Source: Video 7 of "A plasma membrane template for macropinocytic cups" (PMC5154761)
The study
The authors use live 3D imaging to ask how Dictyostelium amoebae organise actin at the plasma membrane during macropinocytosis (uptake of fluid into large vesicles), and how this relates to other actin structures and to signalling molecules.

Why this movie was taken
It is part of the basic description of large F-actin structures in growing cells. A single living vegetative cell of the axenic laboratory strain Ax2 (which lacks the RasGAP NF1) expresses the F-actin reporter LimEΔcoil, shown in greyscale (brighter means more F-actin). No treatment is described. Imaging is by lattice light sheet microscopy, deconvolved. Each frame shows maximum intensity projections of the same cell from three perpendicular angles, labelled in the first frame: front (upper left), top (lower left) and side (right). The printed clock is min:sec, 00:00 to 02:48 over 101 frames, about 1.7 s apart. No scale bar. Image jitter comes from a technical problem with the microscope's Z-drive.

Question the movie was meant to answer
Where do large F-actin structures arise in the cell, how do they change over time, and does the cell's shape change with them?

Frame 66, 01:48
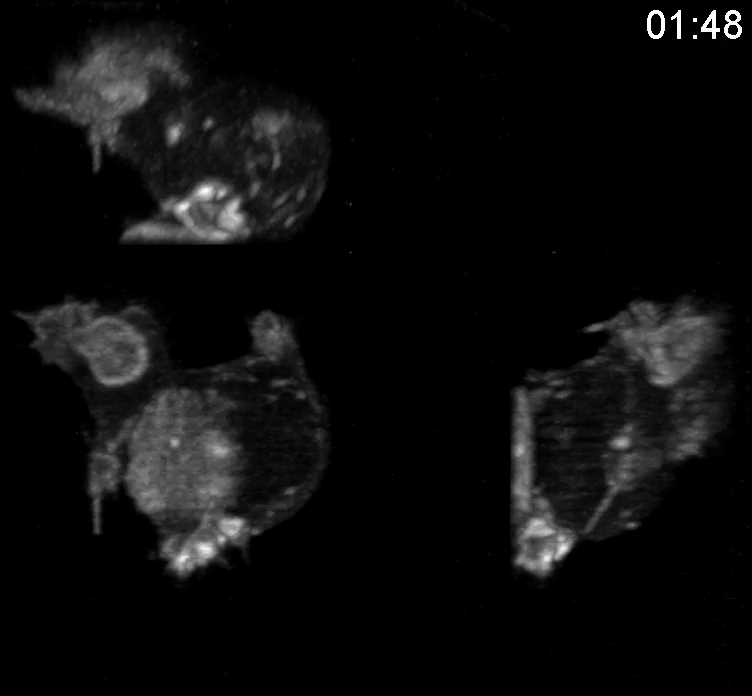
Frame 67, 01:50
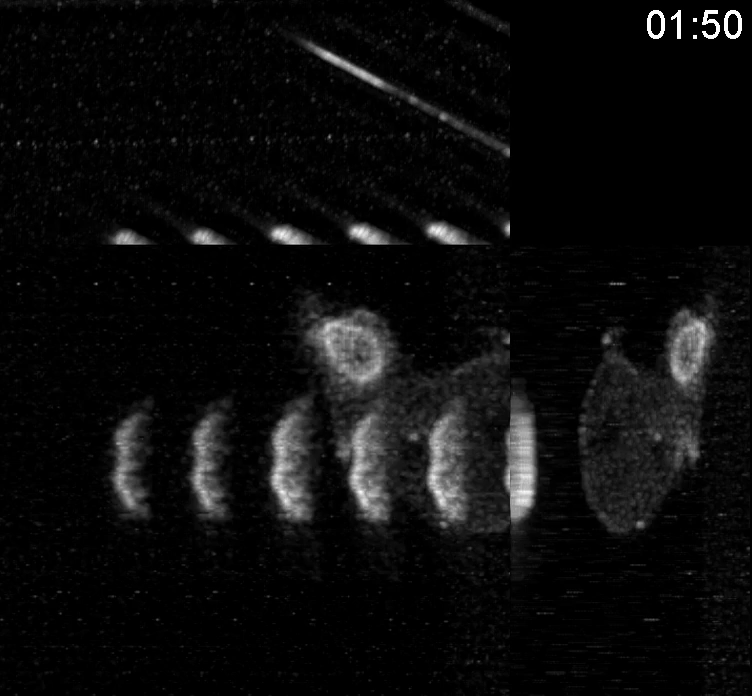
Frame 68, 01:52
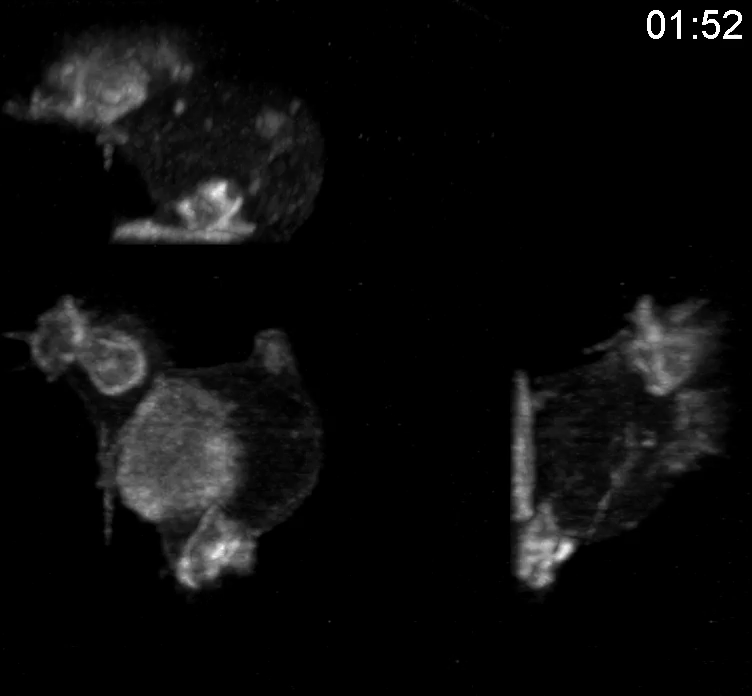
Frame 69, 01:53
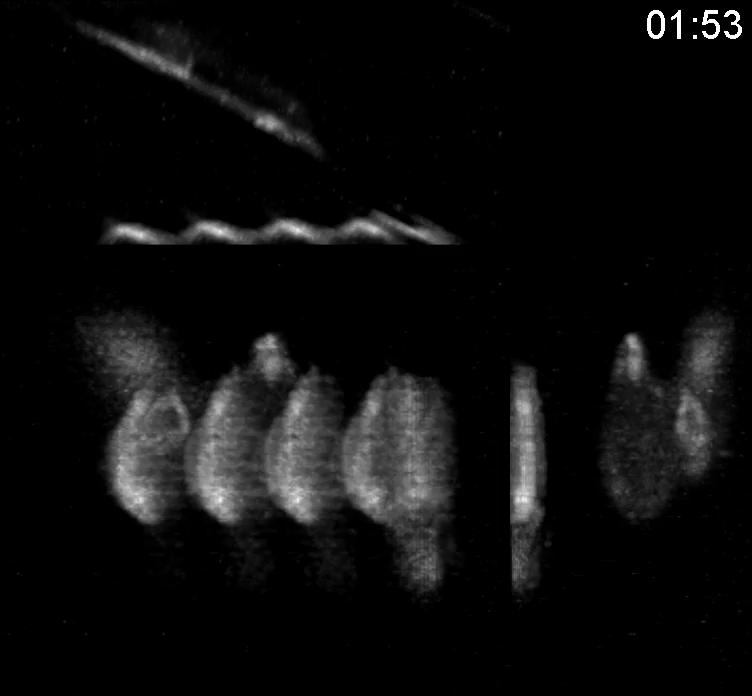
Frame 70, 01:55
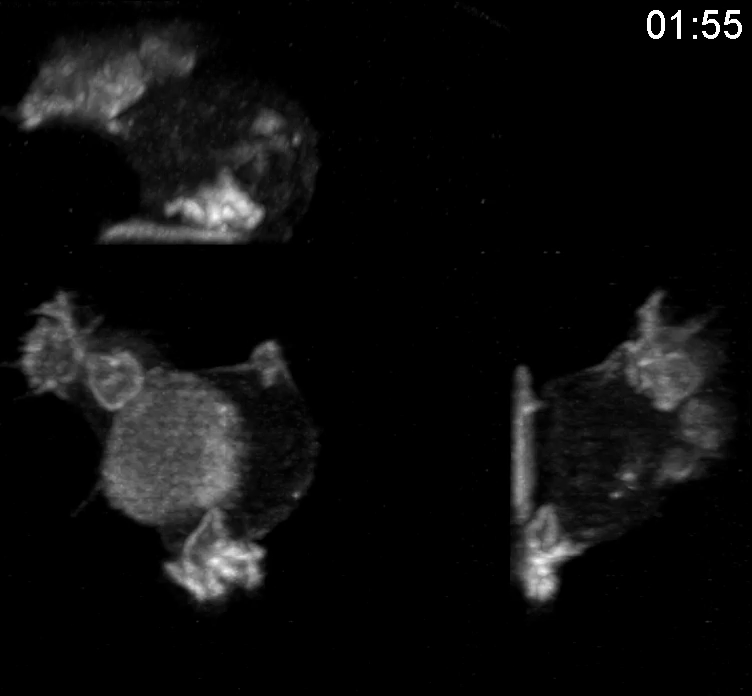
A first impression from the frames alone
Feeding sites elsewhere lapse as the basal sheet takes over the cell. Seen: while the basal sheet grows from 01:48 to 02:48, the narrow-arm knob, spiky-end ring and lower-body cup are lost, and the upper ruffles shrink to a small tuft. Before this the cell had kept several sites and replaced lost ones. Inference: a large planar actin domain may draw on a limited pool of actin, Arp2/3 activators, signalling or membrane and suppress cups. Alternatively, spreading may raise membrane tension and stop cup growth. The movie shows correlation in one cell only.

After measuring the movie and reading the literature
Spreading basal actin sheet replaces feeding ruffles
In one amoeba the feeding ruffles elsewhere disappear while a flat actin sheet spreads underneath, as the authors already state for this same movie, but whether the sheet causes the loss is untested.

No test of cause could be run: only one cell has a full basal sheet, and there is no signalling marker, tension readout or perturbation. What follows is about that cell.

An Ax2 amoeba starts with feeding ruffles on arms and upper surface. Late on, actin beneath it spreads into a flat sheet and the cell becomes bell-shaped. Meanwhile the narrow-arm knob, spiky-end ring and lower-body cup are lost (3 of 3 named sites), and the upper ruffles shrink to a tuft.

Brightness appears rescaled frame by frame, so I compared off-base actin with the sheet in the same frame. It falls from about 29 at frame 66 to 19 at frame 92 and 5 to 7 at frames 98-101, while the sheet's front-view width grows from 133 to 292 pixels. The loss is real.

Whether the sheet drives it is much less clear, and several measurements go against it. The off-base fraction had already halved between frames 46 and 54, before the sheet. Front-view width correlates negatively with off-base actin (rho -0.71), but top-view area hardly does (-0.21), and in the side view the relation reverses between frames 74 and 92 (+0.57). The lower-body cup grew beside the early sheet. The last drop fell within about 10 s, in frames spoiled by the Z-drive, as a ring on the upper cell tightened, probably a closing cup (inference).

Other movies show that ruffles can vanish and return. In Video 3 off-base actin falls from 0.44 to about 0.07 with little basal actin, then recovers while basal actin rises. In Video 1 large ruffles nearly vanish twice and return, though basal actin is spread out at the first loss. No repeat of a full sheet with its off-base actin was found in the five movies opened. Video 7 ends too soon to show a lasting absence of cups.

Ordinary turnover without replacement, shared actin or Ras/PIP3 signalling, and raised membrane tension therefore all remain possible.

On novelty the answer is plain. The authors say of this movie that the wave becomes 'so dominant that other large F-actin structures are suppressed', flattening the cell, and Figure 1H prints the sequence. Figures 5, 6 and 7 do not measure it. What is left is a time course from one cell and a caution about cause. I score it low.

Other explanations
1. Ordinary cup turnover coinciding with sheet growth, about 45%. For: cups close or regress (paper). In Video 3 the off-base fraction falls from 0.44 (frame 50) to 0.06-0.07 (90-94), then reaches 0.44 at frame 148; bright base covers 2-23% of cell width during the fall and up to 56% during the recovery, so off-base actin rose together with base actin; rho over frames 50-150 is -0.09. In Video 1 large ruffles are nearly gone at 00:51 and 02:37 and return. Against: Video 1 has spread-out basal actin at 00:38-00:51, so it is not a clean no-sheet control; Video 3 uses a cell-body reference, not the sheet reference; Video 7 ends about 10 s after the last drop, so lasting absence is unknown.
2. Sharing of limited actin, nucleators or Ras/PIP3 (a way the wave could cause it), about 20%. For: the paper treats cups and basal waves as the same kind of patch. Against: weak area correlation.
3. Higher membrane tension from spreading (likewise), about 20%. For: loss is greatest at greatest spreading. Against: no tension readout.
4. Bleaching, display scaling or depth loss, below 5%: same-frame reference and changed outlines.
5. Ruffles leaving the imaged volume, below 5%: the final tuft lies inside the frame.

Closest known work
PMC5154761 (opened, source paper): same cell, same movie, same conclusion. Left as new: only the stepwise time course in one cell and the evidence that the correlation is weak. PMC2851664 (passages opened): PIP3-dependent basal actin waves resembling phagocytic cups; the passages read do not describe loss of dorsal cups. PMC7616836 (passages opened): stalled-wave model of cups and tension within a cup; nothing on basal waves suppressing cups in the passages read. PMC9563996 (abstract only): switches between amoeboid and keratocyte-like migration with raised Ras activity.

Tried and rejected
Cell-body brightness as reference in Video 7: non-monotonic, with display dips; kept as contrary evidence but not as the main measure. Raw off-base to basal ratio (about 5.7 to 0.9): much of it is the growing denominator. Top-view sheet area: noisy (27,347 at frame 70, 19,491 at 72), since ruffles project onto the sheet; still reported because it goes against the claim. Video 3 after about frame 218: unusable brightness jumps. Calling Video 1 a clean no-sheet control was rejected.

